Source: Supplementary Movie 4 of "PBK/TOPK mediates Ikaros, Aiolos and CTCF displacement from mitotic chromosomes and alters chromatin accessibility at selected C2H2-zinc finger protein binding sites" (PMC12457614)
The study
The authors use mouse preB cells (Abelson-transformed, grown in suspension) to ask how Ikaros, a lymphoid C2H2-zinc finger transcription factor, is distributed through the cell cycle, and whether kinases control this.

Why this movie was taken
Fixation can alter how proteins appear on mitotic chromosomes, so the authors tagged Ikaros at its own gene (Ikzf1) by CRISPR/Cas9 and filmed living cells. This is knock-in clone 2.2, homozygous for Ikaros-mNeonGreen; the other three movies show other clones. No inhibitor treatment is mentioned for this movie. Three panels: left, DNA stained with SiR-DNA (grey; magenta in the merge); middle, Ikaros-mNeonGreen (grey; green in the merge); right, the merge. Spinning-disk confocal, 60x objective, z-stacks with 3 µm steps; how the stacks were turned into the displayed image is not stated. One frame every 3 min, 28 frames; no clock is printed. Scale bar 5 µm (right panel).

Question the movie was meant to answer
Where is Ikaros relative to the DNA in living cells as they go through mitosis, and does this change over time?

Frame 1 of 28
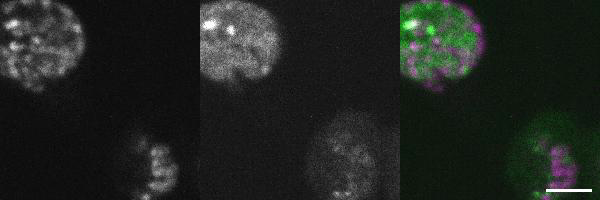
Ikaros is a lymphoid transcription factor that grips DNA through C2H2 zinc fingers. In this preB clone both Ikzf1 alleles carry mNeonGreen, so the signal should report essentially all of the cell's Ikaros at near-native levels, while SiR-DNA marks chromatin. Ikaros is known to bind satellite repeats and gather at pericentromeric heterochromatin in lymphoid cells [PMC3747153]. Earlier work showed that mitotic phosphorylation of the linkers between zinc fingers weakens its DNA binding [PMC4359306]; the movie asks where Ikaros goes in unfixed cells as chromosomes condense, separate and decondense.

Two states are present at the start. The upper cell is in interphase: its round nucleus holds nearly all the Ikaros, spread through the nucleoplasm with a few intense foci. One of the two brightest coincides with a DNA-dense spot, probably a pericentromeric cluster, yet many other dense spots and the nuclear rim are relatively poor in Ikaros.

The lower cell, cut by the field edge, is in or just leaving mitosis: its chromatin is a compact, cross-striped bar, which could be a plate seen edge-on or one telophase chromosome set. Its Ikaros argues for telophase. Much still fills the rounded cell, but the signal over the chromatin is about a quarter above the surrounding cytoplasm, with a few bright foci at the bar's ends and edge. Ikaros therefore seems to be returning to this chromatin rather than leaving it.

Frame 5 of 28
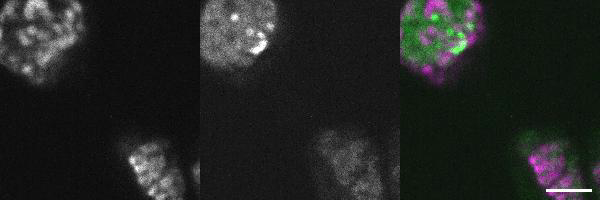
The lower cell is finishing mitosis, and its chromatin is regaining Ikaros. Over these 12 minutes the compact, striped bar widens into a textured mass, as telophase chromatin does when it decondenses. Ikaros over it climbs from about 1.3 to 2 times the level in the surrounding cytoplasm and fills the same outline, including a lobe that lies mostly out of focus. A metaphase plate would keep its Ikaros low, so re-forming of a daughter nucleus with rebinding or early import fits better. The cell is cropped and may be rolling, so part of the widening could be a change of view.

The foci at the ends of the bar fade as this broader signal builds, so focal Ikaros may be a brief stage of the return. The densest DNA lies along one long side of the bar. DNA with Ikaros over it appears at the field edge beyond the opposite side, where a sister would sit, although it could be a neighbour.

The interphase cell still confines Ikaros to its nucleus. Its bright foci change between frames and now form a cluster near the nuclear edge, only partly overlapping dense DNA. Cell rotation through the imaged planes probably explains much of this, though some foci could be merging.

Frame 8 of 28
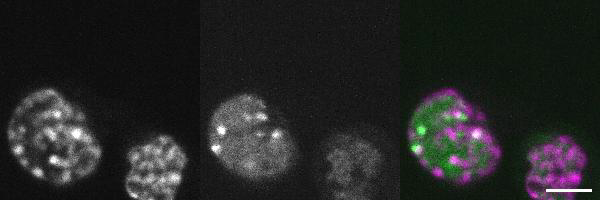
The lower cell is now an early G1 daughter with Ikaros concentrated in its re-formed nucleus. Over these 9 minutes the bar opens into a rounded nucleus with many separate DNA-dense spots, probably chromocentres, and its visible area grows by about half. Ikaros over it rises from about 2 to nearly 3 times the surrounding cytoplasm, as expected if an intact envelope is importing it. Ikaros is spread through this nucleus and does not follow the densest DNA, and no bright foci remain, so the early focal signal has given way to a broad pool. Part of the area change reflects the cell moving further into view.

The interphase cell, probably the same one after drifting, keeps Ikaros throughout its now indented nucleus. Its foci nearly vanish from view, then several reappear within 3 minutes, which points to rotation through the widely spaced planes more than disassembly. Several now coincide with DNA-dense spots, strengthening the case for pericentromeric binding, but others lie beside them and many dense spots have no Ikaros focus.

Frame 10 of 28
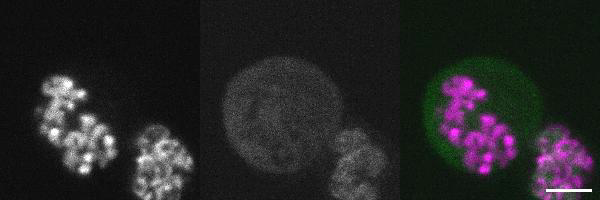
The upper cell enters mitosis, and its Ikaros seems to leave chromatin in two steps. Three minutes after the last foci, its chromatin has condensed into thick threads around a deeper nuclear cleft, consistent with prophase. Ikaros remains inside the nucleus but lies mostly between the threads: the densest DNA, which was richer in Ikaros than loose chromatin 3 minutes ago, now holds about 30% less. The bright foci have gone. Binding therefore probably weakens before the envelope opens, which fits linker phosphorylation starting in mid-to-late prophase in human cells [PMC4359306], although foci could be outside the imaged plane.

By the next frame the envelope has evidently broken down: the chromosomes are compact clumps, and Ikaros fills the whole cell, slightly depleted over the DNA. Its dimness probably reflects dilution into a larger volume more than destruction, because the summed signal across the cell section barely changes.

The lower cell shows the opposite state side by side. Its early G1 nucleus, now slightly lobed, holds Ikaros at about three times its own cytoplasm and above the level in the new mitotic cell.

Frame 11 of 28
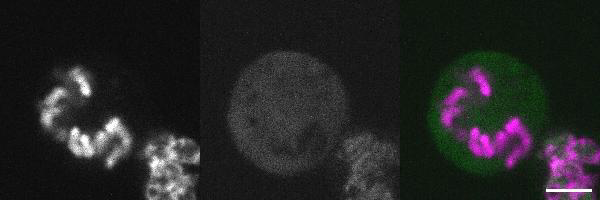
The upper cell is now clearly in prometaphase. Within 3 minutes its clumped chromatin has resolved into separate rod-like chromosomes curving around a DNA-free centre. Several rods have a brighter end facing inward. Mouse chromosomes carry their centromeres near one end, beside AT-rich satellite DNA that Hoechst-based dyes such as SiR-DNA favour, so these are probably pericentromeric ends gathered around a forming spindle, with arms pushed outward. The spindle itself is unlabelled, and the open arc may be one section through a ring.

Ikaros stays evenly dispersed through the cell, and its faint shadows now match some chromosomes, especially the group nearest the neighbouring cell. The bright chromosome ends show no Ikaros foci, so release seems to include the pericentromeric DNA it probably occupied in interphase; weak or brief binding could still be hidden.

The lower cell, partly out of view, keeps its modest Ikaros within a lobed chromatin region, which still fits a re-forming nucleus.

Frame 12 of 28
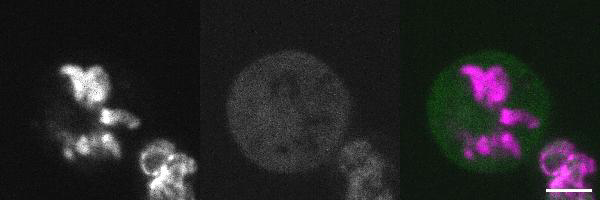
The upper cell is still in prometaphase, and its chromosomes have not yet formed a plate. In 3 minutes the visible chromosomes go from an arc to an upper cluster, a lone rod and a lower group around a DNA-poor space. Spindle forces are probably moving them, but rolling of this suspended cell could bring different chromosomes into view. The lone rod's bright end still faces inward with its arm outward, supporting centromeres held toward a spindle.

Ikaros remains evenly dispersed, and its faint shadows have moved to the new chromosome positions, most clearly at the upper cluster. That match argues for real exclusion from condensed chromatin rather than random patchiness. No foci appear at the bright ends, where Ikaros is about 30% below the surrounding cytoplasm.

The neighbour's chromatin now shows a hollow lobe rimmed by DNA, with Ikaros inside at about three times its cytoplasm. This is the cell that left telophase at the start, so the lobe fits chromatin against a re-formed, folded nuclear envelope in early G1. Its own anaphase was not seen, so a segregation error remains possible.

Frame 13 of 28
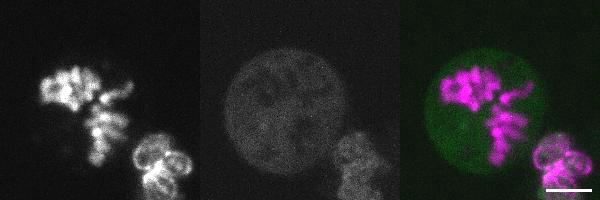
The upper cell remains in prometaphase, but its chromosomes are now gathered more closely. In 3 minutes the three separated groups become a crooked, nearly continuous band, with a knot of chromosomes at one end and a column at the other. Two bright, probably pericentromeric, ends lie along the column with arms projecting sideways, and a nearby rod points its arm outward. This suggests congression toward a plate, although rolling of the cell could also bring a different view into the imaged planes.

Ikaros remains dispersed, and its shadows have again followed the DNA, now under both the knot and the column. Repeated matching strengthens the case for exclusion from condensed chromosomes, and the bright ends still carry no Ikaros foci.

The neighbour now shows several hollow, DNA-rimmed lobes with Ikaros inside and confined to them, so its early G1 nucleus is intact enough to hold protein. Lobed or indented interphase nuclei are common in other clones of this line, so the shape alone does not show failed segregation, although such separate round lobes could also be a fragmented nucleus.

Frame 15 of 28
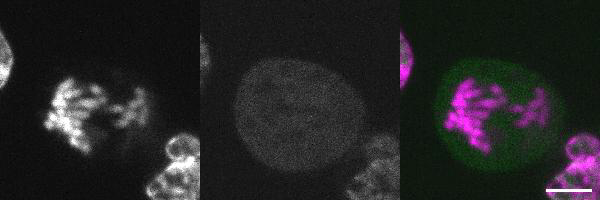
The upper cell has probably entered anaphase. At first the chromosomes form a more compact band, still with gaps and most arms pointing to one side. Three minutes later there are two separated groups, and the rounded cell has lengthened along the axis between them. The larger group now has its bright, probably pericentromeric, ends facing outward while its arms trail toward the other group, as expected when kinetochores pull centromere-first toward a pole. The second group is smaller and dimmer, probably because part of it lies outside the imaged planes. A rolled prometaphase ring is still possible, but the reversed arm direction and cell lengthening favour anaphase.

Ikaros remains dispersed through the cell and has not returned to either group, even at the bright ends. Its shadows over the DNA are fainter than before, which could mean exclusion is easing or simply weak contrast.

The neighbour's nucleus still has hollow lobes with modest Ikaros, which does not settle its fate.

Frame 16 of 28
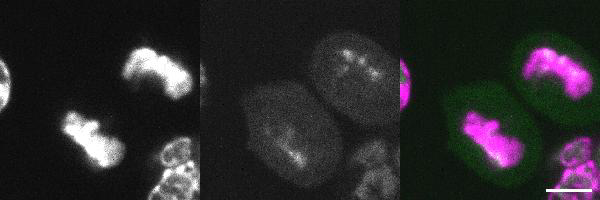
Ikaros returns to chromatin as the cell leaves mitosis, about 18 minutes after the envelope broke down. Anaphase is now confirmed: within 3 minutes the two chromosome groups have moved far apart and compacted into curved bars, and a furrow has nearly or fully divided the cytoplasm, as in late anaphase or early telophase.

In both daughters Ikaros gathers in bright foci along the bars, as a row of discrete spots in the upper one and a streak in the lower. In both, the brightest Ikaros lies about 1 µm poleward of the chromatin's centre. Centromeres lead toward the poles, so these are probably pericentromeric clusters, although the DNA signal is too saturated to match them to dense spots.

Much Ikaros still fills both cytoplasms, and no nuclear compartment stands out. Local rebinding therefore seems to precede bulk nuclear import and decondensation. Loss of Cdk1 activity and dephosphorylation of the zinc-finger linkers could explain this rapid switch; in human cells the linkers lose phosphate gradually during telophase [PMC4359306], but neither is measured here.

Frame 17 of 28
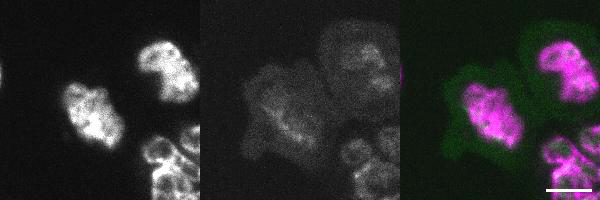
Both daughters are now in telophase, and their chromosomes have begun to loosen while Ikaros stays on them. Within 3 minutes the compact bars have become broader masses with internal texture, consistent with early decondensation. The lower daughter's outline has become lobed, probably cortical blebbing as it finishes cytokinesis.

In that daughter, Ikaros still forms a streak along the poleward side of the chromatin, partly overlapping the brightest DNA. Its persistence in the place expected for leading centromeres strengthens the pericentromeric reading. In the upper daughter the row of foci gives way to broader patches within the chromatin, which could mean Ikaros is spreading to more sites, or that foci have left the imaged planes.

Substantial Ikaros remains in both cytoplasms, so nuclear import is far from complete. Chromatin binding therefore still appears to lead full nuclear recovery.

The neighbour's rounded, DNA-rimmed lobes contain Ikaros, some of it now along the rims, supporting a multilobed or fragmented nucleus without settling its cause.

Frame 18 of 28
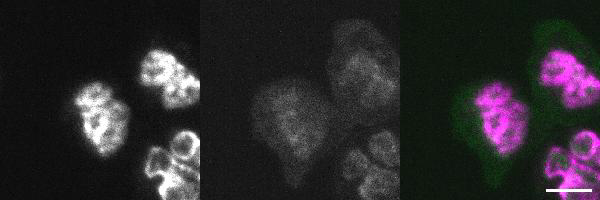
The daughters continue to rebuild their nuclei, and Ikaros is shifting from focal to broader association with chromatin. Over these 3 minutes the chromatin swells into rounded lobes around DNA-poor spaces, as expected of telophase chromosomes decondensing. Those spaces could be re-forming nucleoli, folds, or the centre of the ring that telophase chromosomes often form.

In the lower daughter, the sharp Ikaros streak has given way to a diffuse patch that is still biased toward the poleward side. Ikaros may be spreading to more sites as DNA opens, though the streak could also have rotated out of the imaged planes. Ikaros over the chromatin is still about 1.7 times the cytoplasm, as it was in late anaphase, so the pattern has changed before any clear gain from import. The lower daughter's blebs have subsided, leaving one tapered tail pointing away from its sister, so it is unlikely to be the midbody bridge.

The neighbour, further past its own division, keeps its DNA-rimmed lobes with Ikaros inside.

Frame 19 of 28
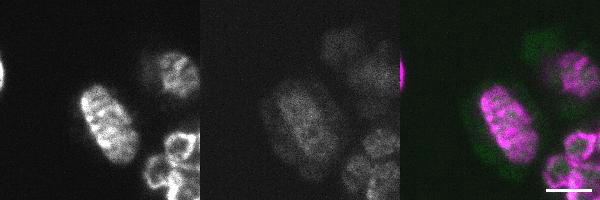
The lower daughter has probably regained a nuclear compartment and begun importing Ikaros, about 9 minutes after Ikaros first reappeared on its late-anaphase chromosomes. Within 3 minutes its lobed chromatin has become a smooth, elongated oval, and Ikaros now fills that same outline at about 2.3 times the surrounding cytoplasm, up from a steady 1.7. A sealed envelope, which is not labelled, would explain this contrast, although Ikaros binding throughout the chromatin could contribute.

Several DNA-dense spots line the side facing away from the sister, as expected if pericentromeric clusters keep their poleward position after division. Ikaros is not clearly concentrated there, so the early focal pattern has given way to a broad nuclear one, unless foci lie outside the imaged planes.

The upper daughter is dimmer and partly out of view. Some Ikaros still overlies its chromatin and some lies in a DNA-free patch, probably cytoplasm, so its import cannot be judged.

The neighbour keeps its hollow lobes, and a straight, intense Ikaros streak now lies on dense DNA in the crease between them. It could be Ikaros bound to compact chromatin along a nuclear fold.

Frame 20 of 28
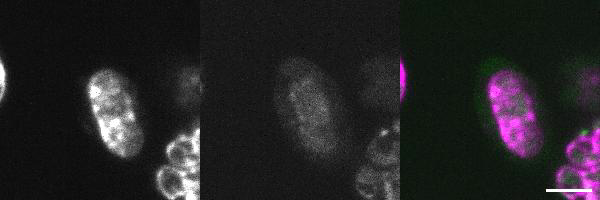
The lower daughter keeps Ikaros concentrated in its re-formed nucleus, supporting the compartment inferred 3 minutes ago, while its chromatin sorts into denser and looser territories. The several DNA-dense spots on its poleward side now appear as fewer, larger clumps around DNA-poor zones. Pericentromeric clusters may be merging into chromocentres as nucleoli re-form, although rotation through the widely spaced planes could produce the same view.

Ikaros does not follow these clumps. It fills the nucleus broadly and is relatively prominent in the DNA-poor middle, so much of it may be nucleoplasmic or bound to open chromatin. The early telophase foci have not been rebuilt as stable interphase-like foci here. Ikaros still visible in the cytoplasm means import remains incomplete.

The upper daughter is now too far out of view to judge.

In the neighbour, Ikaros has shifted from filling the lobes to tracing their DNA-rich rims, with a few bright foci near the edge. This could reflect binding to peripheral chromatin, or a different section through the lobes.

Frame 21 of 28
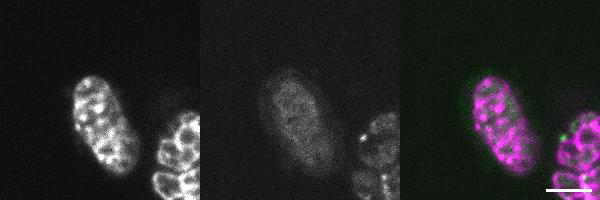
The lower daughter's nucleus keeps opening into an interphase-like layout, with Ikaros held inside but not rebuilt into foci. Over these 3 minutes its chromatin resolves into many compact DNA-dense spots and strands across a larger nucleus, plus one DNA-rimmed hollow that is probably a re-forming nucleolus. My idea that pericentromeric clusters were merging now looks doubtful: many separate spots are visible again, so the larger clumps were probably overlapping or out of focus.

Ikaros still fills the nucleus broadly, with small darker gaps and no enrichment at the dense spots. Dim signal persists in the cytoplasm, so import is still incomplete. Pericentromeric binding at anaphase exit may therefore have been transient, or is now spread over many weaker sites.

The neighbour retains its hollow lobes, and its outer-edge Ikaros focus is brighter, at over four times its nuclear median, beside rather than clearly on dense DNA. The straight Ikaros streak also persists in the crease between lobes, over dense DNA. These could be local chromatin binding along nuclear folds or Ikaros aggregates.

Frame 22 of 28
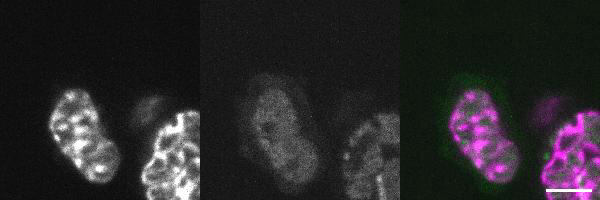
The lower daughter continues early interphase with Ikaros held in its nucleus, now about 18 minutes after Ikaros first returned to its chromosomes. The nucleus has bent at a shallow waist, and Ikaros follows this new outline above a faint cytoplasmic haze, as expected if an intact envelope confines it. Import still looks incomplete.

DNA-dense spots, probably chromocentres, stand out against looser chromatin, yet Ikaros forms no matching foci and even leaves a small dark gap near some of them. That gap could be a nucleolus or compact chromatin. The DNA-rimmed hollow seen 3 minutes ago is no longer clear, so it is weak evidence for a stable nucleolus; the bending suggests a different section is in view.

The neighbour keeps its DNA-rimmed lobes. Its edge Ikaros focus has dimmed to about half, which could be a change of section, while the straight streak between lobes persists over dense DNA. A faint, blurred DNA patch between the cells might be the upper daughter coming back toward focus.

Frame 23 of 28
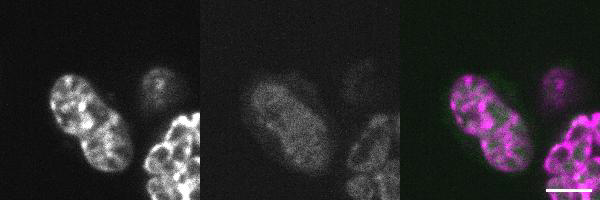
The lower daughter is settling into early G1 with Ikaros spread through its nucleus and still not rebuilt into foci, about 21 minutes after Ikaros first returned to its chromosomes. Over these 3 minutes the nucleus lengthens and keeps its shallow waist, and Ikaros fills the new outline almost evenly. Its level is now about three times the cytoplasm. Continued import and decondensation could enlarge the nucleus, but tilting of the cell would look similar.

Chromocentre-like DNA spots persist near the waist without matching Ikaros enrichment. Ikaros is just as strong over looser chromatin, so any specific pericentromeric binding is hidden in a broad nuclear pool. Weak cytoplasmic signal remains beside the nucleus.

The DNA patch between the cells is now a small rounded body with a denser spot and faint Ikaros partly around it. It could be the edge of the upper daughter's nucleus, but its identity and Ikaros import remain uncertain.

The neighbour keeps its DNA-rimmed lobes. Its Ikaros streak persists over dense DNA between lobes, though fainter, and a weak edge focus remains. A streak lasting at least 12 minutes is unlikely to be random noise in one section.

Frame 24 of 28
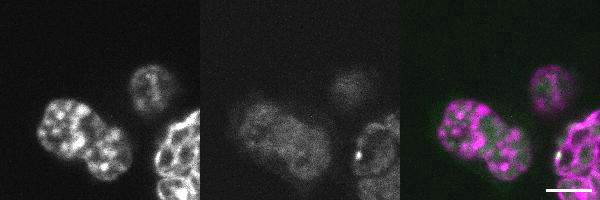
The lower daughter remains in early G1 with Ikaros held in its nucleus but not gathered into foci, 24 minutes after Ikaros first returned to the chromosomes. Its nucleus now has two clear lobes, and several round chromocentre-like spots stand out in each. Ikaros shows no matching enrichment and is relatively prominent in the DNA-poor zone near the waist, so much of it is probably nucleoplasmic or bound to open chromatin. A faint cytoplasmic haze persists.

The uncertain DNA body between the cells is now a larger, round nucleus with internal texture, and Ikaros overlaps its DNA instead of lying around it. It is probably the upper daughter coming back into the imaged planes; if so, it too has concentrated Ikaros in its nucleus, without visible foci.

The neighbour again shows Ikaros along its lobe rims and one intense focus at the outer edge, now overlapping rim DNA. Its recovery from the dim spot of 3 minutes ago suggests a change of section, though re-formation is possible. The streak between lobes is no longer in view.

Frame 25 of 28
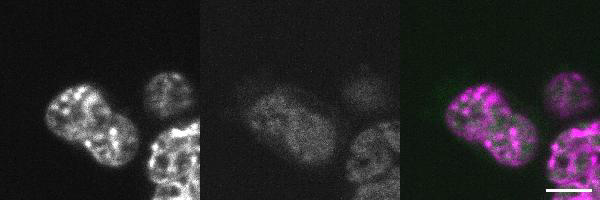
The lower daughter stays in early G1 and its Ikaros arrangement is essentially unchanged, 27 minutes after Ikaros first returned to the chromosomes. Ikaros fills both nuclear lobes as a smooth pool with small darker gaps, while the DNA shows sharp, round chromocentre-like spots, including one at the waist, with no matching Ikaros foci. The spots have changed position and the waist is shallower, which could be chromatin settling or simply rotation. Either way, the focal binding seen at anaphase exit has not been rebuilt in the sections shown.

The probable upper daughter keeps a dim Ikaros pool over its textured DNA, again without foci, so both daughters seem to share this diffuse state.

The neighbour loses its intense edge focus from view, so that spot is strongly section-dependent or short-lived. Its Ikaros now looks weaker inside at least one DNA-rimmed hollow than around it. Some of the hollows I called lobes may therefore be nucleoli ringed by chromatin inside one nucleus.

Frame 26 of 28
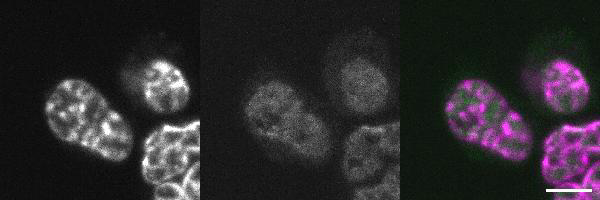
The probable upper daughter now clearly has an interphase nucleus with Ikaros concentrated inside it, 30 minutes after Ikaros first returned to the chromosomes. Its nucleus has come back into the imaged planes as a smooth oval with DNA-dense clumps, many near the edge. Ikaros fills that oval almost evenly, with no foci at the clumps, and a dimmer halo around it is probably cytoplasmic Ikaros. The sudden brightening of both signals reflects focus, not a 3-minute burst of import. If this is the sister, both daughters have reached the same state: mostly nuclear Ikaros, incomplete import and no rebuilt foci.

The lower daughter is essentially unchanged, with Ikaros still spread through both lobes.

In the neighbour, Ikaros now forms a bright band along a DNA-dense stretch of the nuclear rim. Smaller bodies with their own DNA rims sit against this nucleus, with Ikaros dropping in the gap between them. They could be lobes in another plane or the nucleus of a second cell pressed against it, so they are weak evidence for fragmentation.

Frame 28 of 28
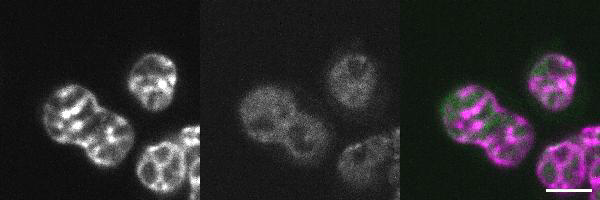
Both probable daughters end the movie in early G1, 36 minutes after Ikaros first returned to their chromosomes, with Ikaros held in the nucleus as a broad pool and still no rebuilt foci. Chromocentre-like DNA is sharper, including a bar in one lobe of the lower daughter, yet Ikaros is not enriched there and has dark gaps beside or partly over some of these clumps. Mouse chromocentres often adjoin nucleoli, so the gaps could be either nucleoli or tightly packed satellite DNA. In the upper daughter, one gap overlaps a DNA-poor zone, which favours a nucleolus. Its cytoplasmic halo has faded, as continued import would predict, although focus also changed.

The lower daughter's waist has deepened again, but rolling could produce this view.

The neighbour's DNA-rimmed hollows differ: one lacks Ikaros and may be a nucleolus, while others contain it, so its abnormality stays unresolved.

Overall, this movie shows Ikaros dispersed through early mitosis, briefly focal on late-anaphase chromosomes, then diffusely nuclear.

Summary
Ikaros binds DNA through zinc fingers, and earlier work showed that mitotic phosphorylation of their linkers weakens this binding [PMC4359306]. Two mitotic exits are visible, and one cell is followed through a whole division. At 0–21 min its interphase nucleus held Ikaros as a broad pool with bright foci, some on DNA-dense spots. At 24 min, in prophase, the foci were no longer visible and Ikaros lay mostly between the condensing threads. By 27 min the envelope had evidently opened and Ikaros filled the cell. Through prometaphase (30–39 min) it stayed dispersed, about 15–20% lower over the chromosomes than around them. The chromosomes separated at about 42 min without Ikaros enrichment. At 45 min, in late anaphase or early telophase, Ikaros gathered in poleward foci and streaks, and its level over chromatin rose to about 1.7 times the cytoplasm. The pattern became diffuse by 51 min while this ratio held, then rose from 54 min as the lower daughter's nucleus probably began import, reaching about 4 at 81 min. Both probable daughters ended with nuclear Ikaros but no foci. The neighbour was probably already in telophase at the start and went from a few foci to a diffuse nuclear pool within about 12 min. Dephosphorylation probably drives the return, but was not measured.

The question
The movie largely answers it for the cells shown. Ikaros's relation to DNA clearly changes: nuclear and partly focal in interphase (frame 1), between the threads in prophase (frame 9), dispersed and mildly excluded from chromosomes in prometaphase (frames 10–13; frame 12 shows the shadows), not yet enriched at anaphase (frame 15), back on chromosomes in late anaphase (frames 16–17), then broadly nuclear (frames 19–28). The authors' movies of three other clones show the same order. Weak or brief binding could be hidden by the soluble pool. Only one full division is followed here, with no clear metaphase plate, 3-min sampling, and planes 3 µm apart in rolling cells. Kinase control is not tested.

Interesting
1. Ikaros returns as foci about 1 µm poleward of each chromatin mass's centre, and spreads before the nuclear-to-cytoplasmic ratio rises. Pericentromeric satellite DNA, which Ikaros can bind [PMC3747153], may be the first high-affinity site available. I am confident of the early return, less of its site. A centromere marker, faster imaging with finer z-steps, and an import reporter would test site and order.

2. Ikaros leaves condensing chromatin before the envelope opens: dense DNA goes from Ikaros-rich to Ikaros-poor within 3 min, and the other clones show the same depletion in prophase. This fits linker phosphorylation in mid-to-late prophase. Confidence is moderate for depletion, but lower for the foci themselves or for their absence 36 min after the return, since foci can lie out of plane. Linker phosphosite mutants and full-volume imaging through G1 would test this.

3. The neighbour's early G1 nucleus has DNA-rimmed hollows, with an Ikaros streak lasting at least 12 min, and one daughter's nucleus becomes bilobed. These could be ordinary lobing, folds and nucleoli, or two touching cells. Faulty segregation is also possible, since light on SiR-DNA can entangle chromosomes in human cells [PMC10509460]. Confidence is low. Lamin, nucleolar and DNA-damage markers, with low-dye and low-light controls, would distinguish these.

